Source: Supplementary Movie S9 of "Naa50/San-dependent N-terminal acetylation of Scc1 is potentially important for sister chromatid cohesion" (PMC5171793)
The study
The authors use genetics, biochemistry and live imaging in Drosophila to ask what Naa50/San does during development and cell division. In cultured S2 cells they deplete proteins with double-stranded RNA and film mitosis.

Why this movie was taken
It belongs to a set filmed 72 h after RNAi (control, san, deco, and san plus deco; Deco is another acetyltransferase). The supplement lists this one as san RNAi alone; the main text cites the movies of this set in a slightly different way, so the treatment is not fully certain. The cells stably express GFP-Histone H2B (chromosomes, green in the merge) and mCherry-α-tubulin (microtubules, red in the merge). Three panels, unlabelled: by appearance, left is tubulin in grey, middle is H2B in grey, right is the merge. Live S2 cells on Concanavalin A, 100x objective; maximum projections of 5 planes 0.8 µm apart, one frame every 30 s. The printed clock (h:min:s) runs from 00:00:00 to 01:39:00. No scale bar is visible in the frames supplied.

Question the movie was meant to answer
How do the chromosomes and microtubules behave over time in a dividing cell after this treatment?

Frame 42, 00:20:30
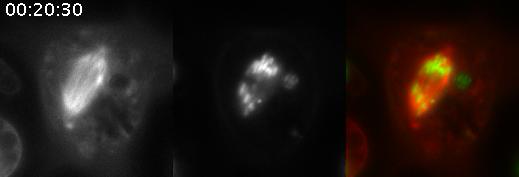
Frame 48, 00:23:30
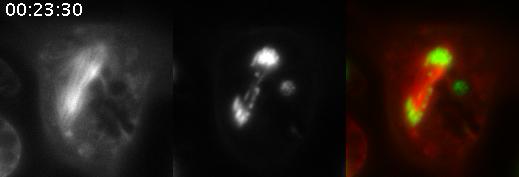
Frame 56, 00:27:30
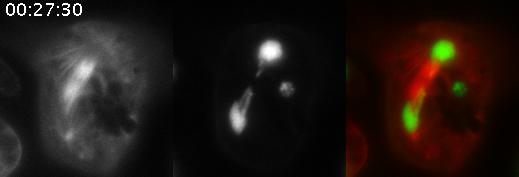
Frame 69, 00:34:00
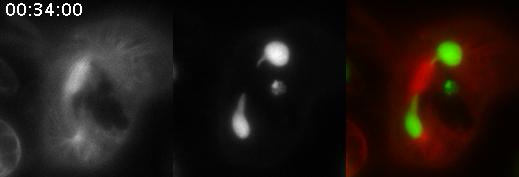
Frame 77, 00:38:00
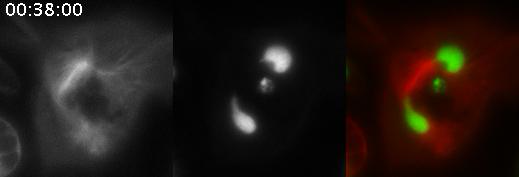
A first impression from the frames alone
The trailing chromatin forms mirror-image stalks joined tip to tip by a thread, suggesting sister arms that stayed linked too long rather than too little cohesion. Seen: at 22:30 to 25:00 two roughly parallel, beaded H2B strands trail from the lower mass and meet near their far end (a hairpin). A thread runs from that end to the upper mass. After the gap opens at about 27:00, each mass keeps a stalk pointing at the other, long on the lower side and short on the upper. Known: arms normally trail behind kinetochores with free ends; catenation, residual cohesion or a dicentric fusion can keep distal arms joined. Inference: the geometry fits late resolution of sister arm ends better than whole lagging chromatids, each pulled from both sides. That is opposite in direction to the early cohesion loss expected for San depletion. The unequal stalks suggest the link parted nearer the upper mass.

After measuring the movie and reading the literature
A thin chromatin bridge that resolves late
In one dividing fly cell treated to lower the enzyme San, the two separating chromosome sets stay joined by a thin chromatin thread that thins and parts near the middle; this looks like ordinary late untangling of chromosome arms, which was not tested, and does not show that cohesion was too strong.

When chromosomes separate, centromeres lead and arms trail. If sister arms are still tangled, a thread of chromatin joins the two sets until it is resolved. The first reader saw such a thread, read the lower strands as a hairpin, and argued that sisters had stayed linked too long.

What cannot be tested comes first. This is one cell, projected, with no kinetochore or bridge marker. Nothing shows directly that the strands are sister arms or what the thread is made of beyond histone-bearing chromatin.

The thread is real in this cell (1 of 1). The recording is continuous. From frame 46 two strands trail from the lower mass and a thin line runs from the outer one to the upper mass. Its weakest point dims from about 50 levels above background in frame 47 to 6 in frame 56, then reads as background. Each mass keeps a stalk that is later drawn in.

The hairpin is unresolved. Straightened along the division axis, the strands lie in parallel lanes, the inner one fading before the outer one's tip. I first took that as a free end, but a comparison with the far side of the outer strand found extra faint signal between the tips. A faint loop or simple blur could explain it. The tips clearly merge only after frame 53. The gap opens close to halfway, so the claim that the link broke nearer the upper mass fails, although the lower stalk does hold about twice the H2B signal.

The control movie S7 has short mirror-image tails but no thread. The deco movie S8 has a bridge lasting well over ten minutes. S10 and S2 never reach anaphase in an every-frame search, and S6 does not in sampled frames, so repetition in another san cell cannot be judged.

Late resolution of an arm link is the likeliest reading (about 55%). A stretched lagging chromatid, a fused chromosome or projection overlap remain possible. That it contradicts weak cohesion does not follow: the cell lacking Deco, a cohesin acetyltransferase, also bridges.

The paper shows this same cell in Fig. 3C with arrowheads on these strands, and counts segregation defects in 18% of san cells, 20% of deco cells and none of seven controls. Figs 2 and 7 show no bridge. The nearest paper opened reports bridges in S2 cells lacking topoisomerase II; others report fine bridges and stretched chromatids in flies. What is left as new is one cell's time course of thinning and parting, of modest interest.

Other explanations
1. Merotelic lagging chromatid(s) stretched, then pulled one way: about 20%. For: discrete beads; San loss gives single chromatids, though in 5.6% of cells at 72 h. Against: stalks on both masses, thin mid-thread, no compact laggard left. Needs CID imaging; not run.
2. Dicentric or fused chromosome in an aneuploid S2 cell: about 12%. For: thread, unequal masses, possible faint loop between strand tips. Against: parts within minutes without a snap. Not excluded.
3. Normal long arms overlapping in projection: about 11%. For: control tails. Against: the thread stays above background for about 5 min, while the control midzone reaches 0.03-0.04 of mass brightness by frame 98, about 2 min after separation. One control cell only.
4. Splice, bleaching or display artefact: about 2%.

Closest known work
Nearest opened: PMC2525683 (passages). Drosophila S2 cells depleted of topoisomerase II show chromatin bridges 'presumably linking chromosome arms' and lagging chromatids at 72 h. Same cell type and kind of defect; different depletion, with centromere markers. Left as new: only the time course of thinning and parting in one san cell.
PMC5171793 (source, opened): same cell, defect marked and counted; resolution not described.
PMC5451211 (opened, passages): fly embryos; residual catenation in normal metaphase, fine bridges after metaphase topoisomerase II inhibition. Same kind of thread, different cause.
PMC4188515 (opened, passages): fly chromosomes with misplaced heterochromatin gather cohesin and stretch in anaphase. Closest to 'resolved too late'; rearranged chromosomes.
PMC5569077 (opened, passages): long trailing arms at the midzone in fly neuroblasts.
PMC2938479, PMC4718638 (abstracts only): yeast arms stretched by residual cohesion then recoiling; fused-chromosome bridges that rarely break.

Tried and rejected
Parting near the upper mass: rejected. Snap and recoil: not seen at 30 s. Splice or brightness artefact: none. Too much cohesion as the opposite of weak cohesion: not supported. My own claim that the inner strand has a free tip and that its pair had already parted: withdrawn after the far-side comparison found excess faint signal between the tips. Tip-tracking after frame 69 is contaminated by the dim body and not used.

